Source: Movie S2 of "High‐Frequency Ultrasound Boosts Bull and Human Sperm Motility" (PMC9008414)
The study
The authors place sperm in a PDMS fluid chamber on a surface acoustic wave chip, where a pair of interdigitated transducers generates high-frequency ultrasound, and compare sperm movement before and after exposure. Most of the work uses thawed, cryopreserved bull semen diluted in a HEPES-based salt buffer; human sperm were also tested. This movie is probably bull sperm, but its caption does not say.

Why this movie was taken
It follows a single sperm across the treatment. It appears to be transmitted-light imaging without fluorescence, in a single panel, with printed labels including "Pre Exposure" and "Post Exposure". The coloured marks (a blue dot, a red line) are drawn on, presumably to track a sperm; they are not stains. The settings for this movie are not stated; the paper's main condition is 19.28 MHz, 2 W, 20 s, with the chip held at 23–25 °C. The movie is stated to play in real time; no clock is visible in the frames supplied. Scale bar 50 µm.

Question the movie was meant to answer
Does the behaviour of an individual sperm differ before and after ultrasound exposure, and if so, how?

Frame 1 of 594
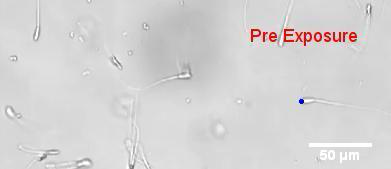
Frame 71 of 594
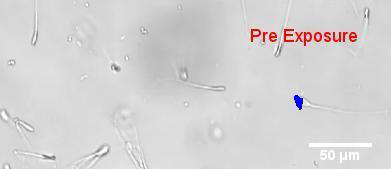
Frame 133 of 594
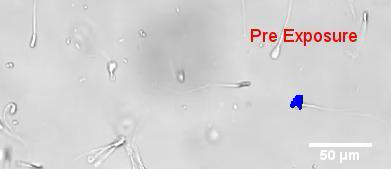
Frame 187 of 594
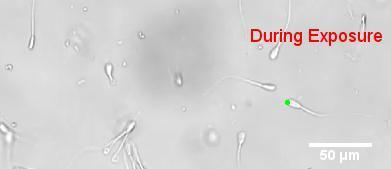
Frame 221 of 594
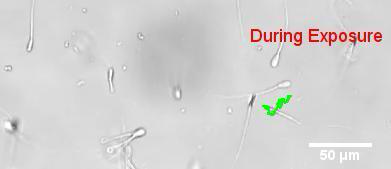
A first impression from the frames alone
An already-swimming neighbour is slowed during exposure and returns to its own baseline afterward. Seen in frames: what appears to be one sperm can be followed through all three phases. Rough measurements from the sheets give about 0.35–0.4 µm per frame before sound, about 0.3 early in exposure, about 0.15–0.2 from about frame 293 to 485 despite strong tail bending, and about 0.3 after sound stops. The marked cell went the other way and kept its gain. Inference: streaming, which carried passive bodies down and along the marked cell's heading, would oppose this neighbour and help the marked cell. Net speed during exposure would then depend on heading. Without flow, the neighbour shows no lasting gain, so a response limited to poor swimmers is plausible but rests on one cell of each type.

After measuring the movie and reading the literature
Swimming sperm slowed during ultrasound, probably by flow
One sperm that already swam well kept beating in the same way during most of an ultrasound exposure but advanced at about half speed, most likely because ultrasound-driven flow pushed against it, and it was back at its old speed, with no gain seen, right after the sound stopped.

What cannot be tested comes first. No passive body at proven equal depth lies beside the cell late in exposure, and neither movie has a plain-flow or reversed-transducer control. The slowing is seen; its cause is inferred.

The slowing is real in 1 of 1 cell followed through all phases. It advanced 0.348 µm per frame before sound, 0.178 over frames 345-490, and 0.362 afterward. The reader's timing needs one correction: for about 65 frames after onset the cell moved at 0.42-0.44, and only then slowed.

Flow is the likeliest cause. All 4 passive bodies tracked during sound drifted downward, 3 of them leftward too; the 2 followed before sound were then nearly still, and a blob stopped at the Post label. At first the cell headed across this drift and slid sideways without losing progress. It then turned up-right, roughly upstream, and progress fell. Lateral head amplitude, yaw amplitude and yaw frequency were the same before and late in exposure. A second swimmer, heading up, slowed about 28%.

Several measurements go the other way. Curvilinear speed fell 12% late in exposure and was still 7% low afterward. At frames 460-490 the cell sped up while a defocused blob drifted fastest. The second swimmer did not slow at onset and left before the end. A modest loss of propulsion is therefore possible.

Movie S1 does not give a clean repeat. Its swimmer is set back during sound, but its tail seems to reach a debris clump, and it stays in place for about 12-15 frames after the Post label. It then exceeds its baseline.

The idea that flow helped the marked cell holds only early. It moved fastest down-left just after onset, yet kept about 0.5 while moving up-left and 0.54-0.56 after sound. The lack of gain in the neighbour is one cell over 101 frames and says nothing about good swimmers in general.

The source paper already labels 'SAW induced flow' setting a swimmer back in Figure 1c and says the flow ends with the sound. Figures 2, 3 and S4 show only before-and-after averages. The later paper PMC10866541 says streaming makes individual tracking problematic and that fast sperm show a saturated boost. Upstream turning in shear is known in bull sperm (PMC4031982).

What remains is one measured cell. It suggests that speeds read during exposure need correction for drift and heading.

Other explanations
1. Sound reversibly weakens propulsion (about 12%). For: net speed halves, curvilinear speed 12% lower. Against: beat frequency and both head amplitudes unchanged, sideways push at onset, no early slowing. Tail waveform itself was not measured.
2. Radiation force or wall contact (about 6%, could add). For: standing waves, and slowing without a clear link to the fastest blob drift. Against: shared drift at several depths; the cell keeps crossing the field.
3. Identity swap at 300-345 (about 2%). Against: both bodies visible apart; slowing begins at 255, before the crossing.
4. Playback or splice artefact (about 2%). Against: duplicates alike, passive bodies speed up while this cell slows.
For the missing gain: good swimmer already at its ceiling, chance in one cell, or too short a look (101 frames). Not separable with n = 1.
For the claim that flow helped the marked cell: it moved at 0.72 and 0.61 at 187-255 down-left with the drift, but 0.27 at 295-345, about 0.5 later while moving up-left, and 0.54-0.56 after. So help is plausible only early, and its retained gain needs no flow.

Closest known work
PMC10866541 (opened by passages; nearest): says streaming and radiation force displace sperm considerably and make individual before/after tracking problematic; 50 human sperm in droplets, larger boost in poor swimmers, 'saturation' in fast ones. Differs: human, 40 MHz, droplets, no speed during streaming in the passages read.
PMC9008414 (source, opened): Fig 1c, flow opposing a swimmer, ending at once. Differs: its cell gains speed; no passive drift measured.
PMC4031982 (opened by passages): bull and human sperm turn upstream in shear and are carried downstream at high shear. Differs: channel flow.
PMC4804285 (not opened): human rheotaxis as passive.
Left as new: one bull sperm measured through the three phases with passive bodies and beat measures beside it.

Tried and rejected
Identity swap: rejected by close frames. Frame duplication: 9-12% in all phases, rejected. Movie S1 as a clean repeat: first accepted, withdrawn after close frames showed a possible tether and delayed release. Second swimmer's first estimate (1.07 to 0.6-0.7, a check, window straddling onset): replaced by 0.86 to 0.62. The first curvilinear result (1.54 in all exposure phases) contained tracker jitter; the corrected, smoothed one falls 12%. Whole-frame registration was inconsistent, not used. Automatic tracks of P2, dot 'dot305', the stuck cell and the post-phase blob slid or locked on tail, trace or scale bar, discarded. Head-flash (rolling) frequency too weak to use.

